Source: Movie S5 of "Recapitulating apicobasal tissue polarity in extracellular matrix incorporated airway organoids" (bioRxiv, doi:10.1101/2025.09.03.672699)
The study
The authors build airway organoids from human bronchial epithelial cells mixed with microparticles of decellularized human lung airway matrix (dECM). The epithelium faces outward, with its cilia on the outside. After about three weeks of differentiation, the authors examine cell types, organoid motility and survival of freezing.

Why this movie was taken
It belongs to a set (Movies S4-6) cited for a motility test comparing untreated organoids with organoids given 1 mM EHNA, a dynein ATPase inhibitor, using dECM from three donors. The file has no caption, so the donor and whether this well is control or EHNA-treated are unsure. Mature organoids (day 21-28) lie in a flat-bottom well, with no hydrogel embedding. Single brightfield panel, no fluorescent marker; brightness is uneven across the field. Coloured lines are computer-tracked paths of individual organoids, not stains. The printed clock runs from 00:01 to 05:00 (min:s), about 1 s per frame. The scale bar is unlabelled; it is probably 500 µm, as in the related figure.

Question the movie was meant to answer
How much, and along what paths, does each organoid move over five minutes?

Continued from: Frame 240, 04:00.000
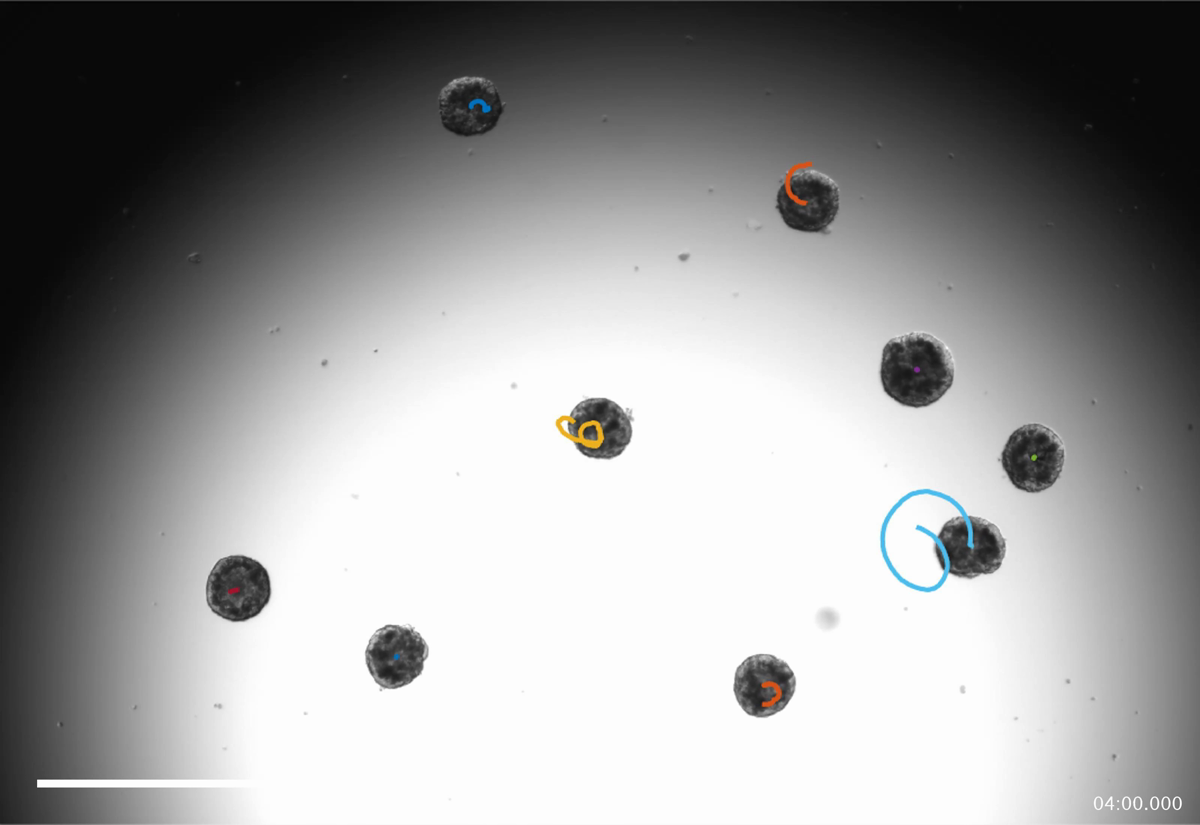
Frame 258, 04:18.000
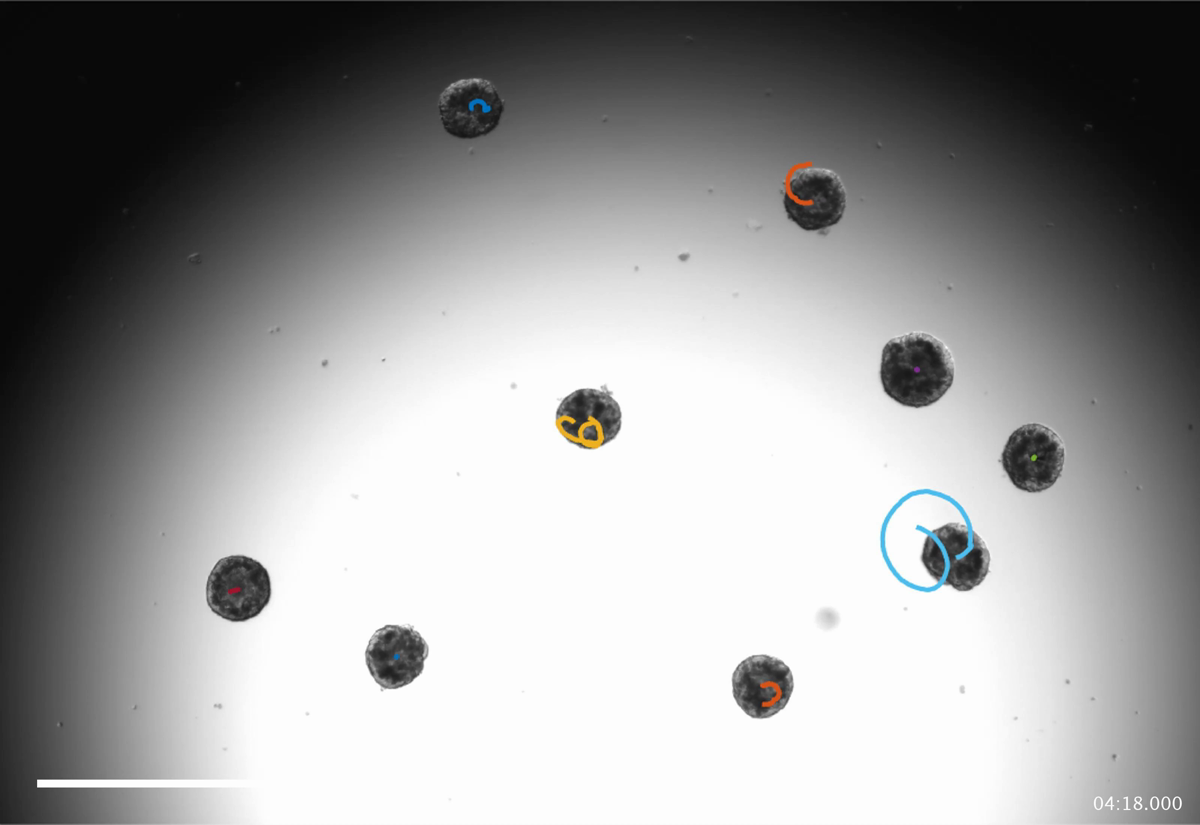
The fastest organoid leaves its lull and begins a second lap, so this pause too was reversible rather than lasting dynein failure. Its bulge swings clockwise from right to lower right, about a tenth of a turn, as its heading shifts from straight down to down-left. It covers about a quarter of a diameter in 18 seconds, the same orientation, heading and pace as around 00:59. This recurrence favours driving patches fixed in the epithelium. The left turn also runs against the upper-left loose particle, still drifting right and down.

The central organoid repeats its 02:20–02:40 course: its clump moves counterclockwise from upper right toward the top while its path bends up and left. It turns about a tenth of a circle, roughly half the earlier rate, so orientation predicts heading better than torque, perhaps because floor contact or beating strength varies.

The upper-right organoid still creeps right, now tipping slightly upward, which the particle's downward drift does not explain. The rest barely travel.

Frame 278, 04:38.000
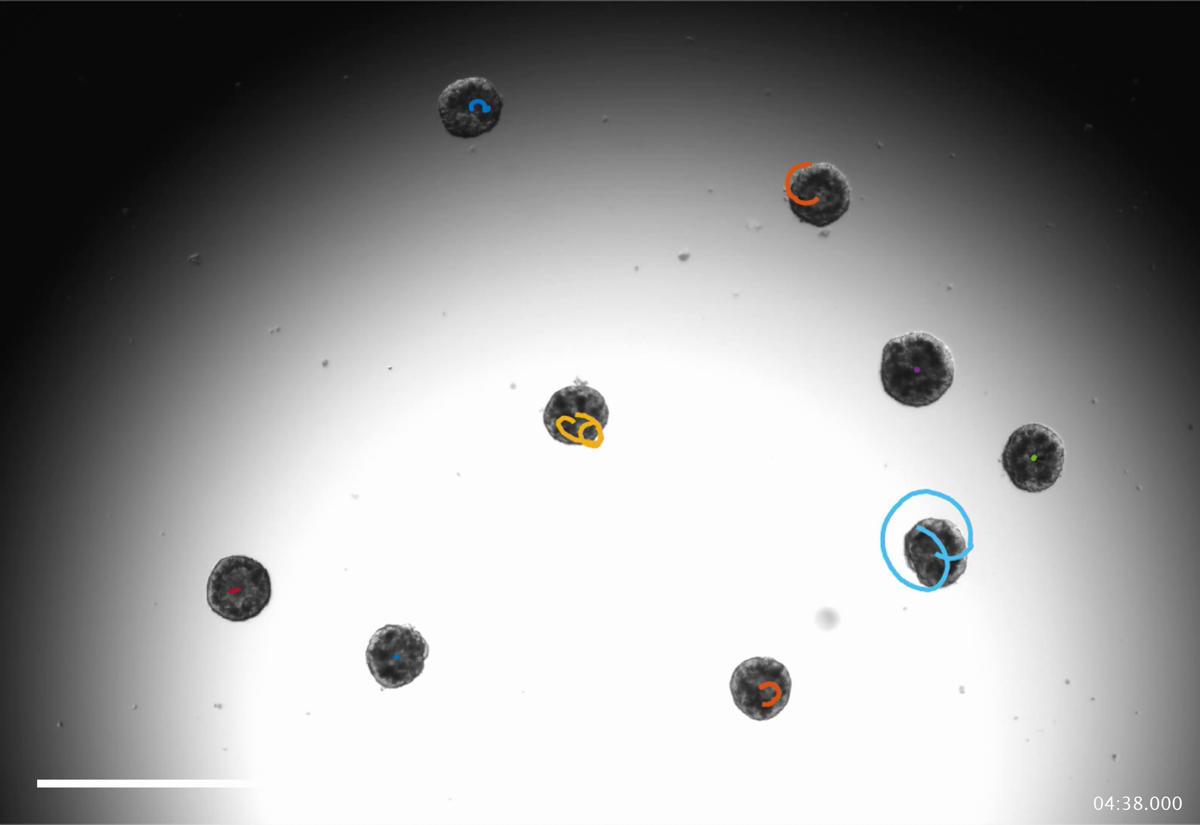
The two strongest movers both travel leftward, while the one loose particle still clearly drifting, to the upper left of the central organoid, goes right and down; this is further evidence that their cilia propel them. The fastest organoid repeats its 01:20–01:39 heading: its bulge swings clockwise from lower right toward the bottom as its course turns from down-left to left and slightly up. It covers about a third of a diameter in 20 seconds at a fairly steady pace, but cuts inside its first loop. Patches fixed in the epithelium may set the heading, while varying speed relative to spin, perhaps from floor contact or rolling, changes how tightly it circles.

The central organoid's clump nears the top, turning counterclockwise by only about a fifteenth of a circle as the body moves about a fifth of a diameter left and slightly up, almost opposite to that particle. Its torque has eased again without stopping travel.

The upper-right organoid creeps farther right and up, turning counterclockwise as its path does; the others scarcely travel.

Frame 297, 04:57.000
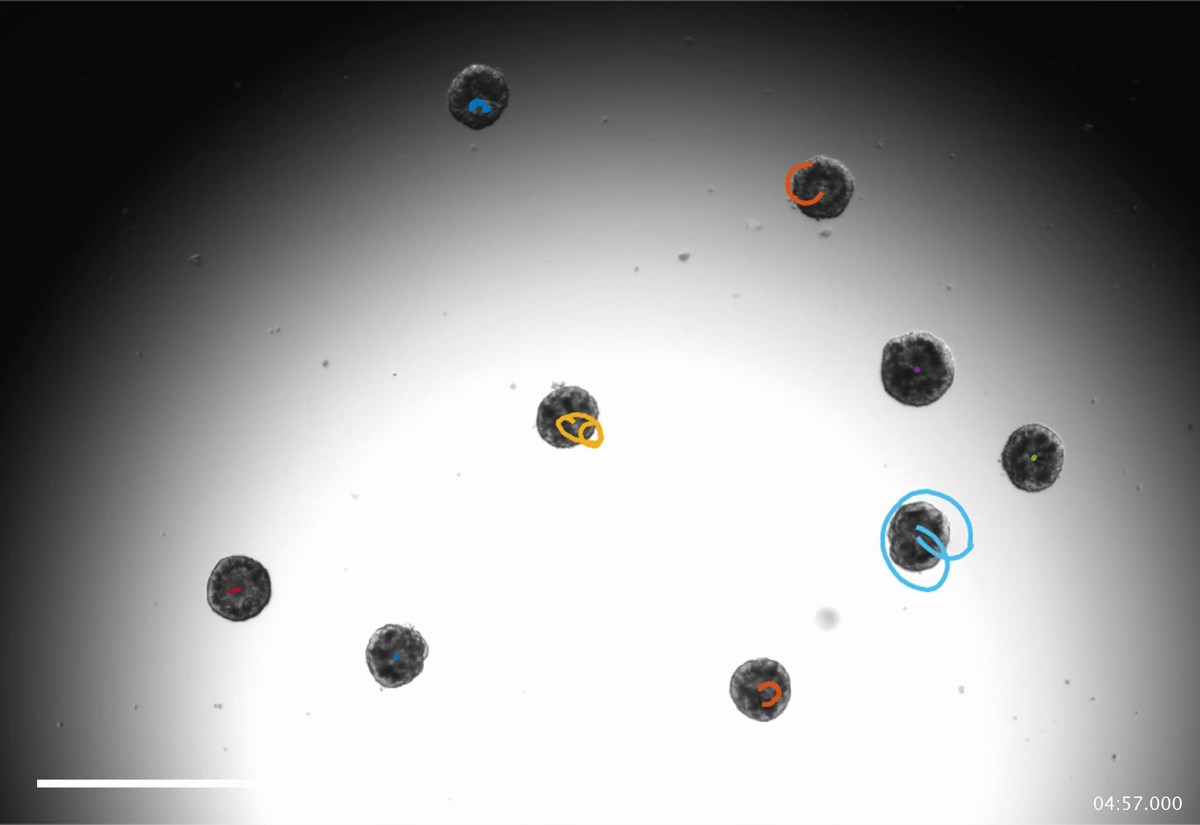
The topmost organoid suddenly breaks from near-rest, and it was already turning beforehand, so its cilia were probably working without carrying it anywhere. From about 04:30 it rotates slowly counterclockwise almost in place until about 04:51, then moves right and up by about a fifth of a diameter in six seconds, briefly outpacing the fastest organoid and spinning about twice as fast as before. Nearby debris stays put, so a shared flow does not explain the burst. Release from a sticking point on the floor would raise travel and spin together and is a good candidate; a roll that redirects ciliary thrust is another.

The fastest organoid covers over a third of a diameter up and left, its bulge swinging clockwise from the bottom toward the lower left, the pairing seen around 01:54. It ends close to its starting point after five or so diameters of path, so net displacement would badly understate its dynein-driven work.

The central organoid turns and drifts left only slowly, while the upper-right one creeps up. Sustained propulsion argues against complete dynein block, but the treatment remains unsettled.

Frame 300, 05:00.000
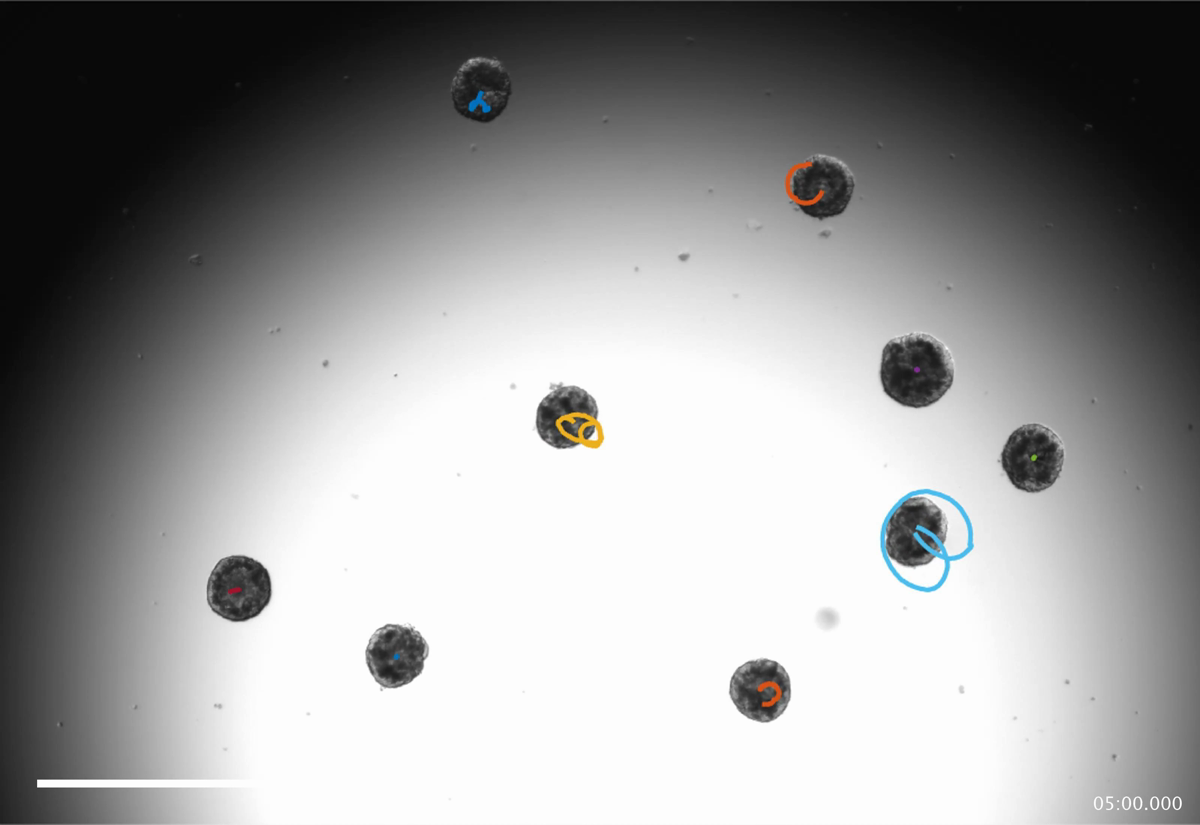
The topmost organoid is being propelled continuously rather than simply jerked free. It moves mostly up and slightly right by about an eighth of a diameter in three seconds, close to its pace in the last interval and faster than any other organoid, while still turning counterclockwise. For a body this small and slow, viscosity should stop motion almost as soon as force ends, so floor release may have started the burst but ciliary thrust probably sustains it. Nearby debris stays put, again arguing against shared flow.

The fastest organoid over the whole movie advances less, almost straight up, while the central and upper-right organoids barely move and the remaining five stay still.

Over five minutes, two organoids traced repeated loops, two drew short arcs, one burst away late and four hardly travelled. Turning sorts them in the same way: the first five all spun, by more than half a turn each, while the other four rotated little or not at all. Fixed ciliary patches and changing floor contact could explain this range. Dynein is probably active in the five that turn, but only comparison with a matched well could show any EHNA effect.

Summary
These apical-out airway organoids are probably propelled by ATP-driven dynein in multiciliated cells on their outer surface, although no cilia are resolved. Patches fixed in the epithelium would give each body its own thrust and torque. The fastest organoid curved clockwise, turning about 1.6 times; it closed one loop and began a second, smaller one, with reversible lulls around 02:28–02:36 and 03:48–03:56. The central organoid made about two counterclockwise turns while tracing small loops, one circuit ending near 03:05. In both, similar body orientations recurred with similar headings (about 00:41 and 03:40 in the fastest), as body-fixed thrust predicts.

Three slower organoids also spun counterclockwise, by roughly two-thirds to three-quarters of a turn each: the upper-right and lowest while creeping along arcs, and the topmost almost in place, with a leftward shift of about a quarter-diameter by 03:40, before its burst at 04:51. The other four showed little or no rotation. Loose particles drifted gently inward (right and down on the left of the field, down near the top, left on the right), and most had slowed greatly or stopped by about 02:00. That flow may have added to some early movements, but it cannot explain opposite rotations or travel that continued afterwards.

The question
The movie answers this clearly for paths and relative movement, but not for treatment. The fastest organoid looped through five to six diameters of path yet finished near its start (05:00). The central one looped through about three diameters. The upper-right organoid followed an arc of slightly over one diameter, and the lowest and topmost somewhat less. The leftmost shifted only about a sixth of a diameter, in the direction of the inward drift, and the other three stayed put. Absolute distances need the scale confirmed. Path and rotation should both be scored, since displacement alone misses organoids that spin in place.

Sustained propulsion argues against complete dynein block. Organoids in Movies S1–S3 of the same study mostly move faster, the typical one followed covering at least about five times the path per second seen here, whereas S4 and S6 are slower, S4 much like this well. That would fit partial dynein inhibition here, but without captions donor or age could explain it equally. Assigning control or EHNA requires the well's identity, and measuring any effect requires a matched well.

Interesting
First, heading followed body orientation across repeated circuits, although speed did not. This could mean that ciliated patches have a stable layout and alignment. In comparable cilia-out bodies grown from human airway cells, circling was associated with asymmetric cilia across the movement axis, and evenly ciliated spheres were proposed to cancel their own thrust [PMC10811512]. I am moderately confident, since only two organoids here completed circuits. Tracking organoids, then fixing and staining acetylated tubulin with their orientation recorded, could test whether patch maps predict paths.

Second, propulsion stopped and resumed separately in different organoids, and the fastest one's two main lulls differed. In the first, travel and turning stopped together, as firmer floor contact or a pause in beating might produce; in the second, travel stopped while turning continued, as if the body pivoted or its thrust cancelled. The lulls are clear, but their causes are not. High-speed imaging of cilia with side views, on adhesive and non-adhesive floors, would separate these.

Third, four of the five turning organoids spun counterclockwise and only the fastest clockwise. This is probably chance patch asymmetry: in the first minute of the five sister movies both senses are common (about 16 counterclockwise to 10 clockwise among those followed), too even to show a bias. Scoring many organoids, with image mirroring checked and each re-tested after being turned over, would test for a weak bias from chiral beating near a surface.

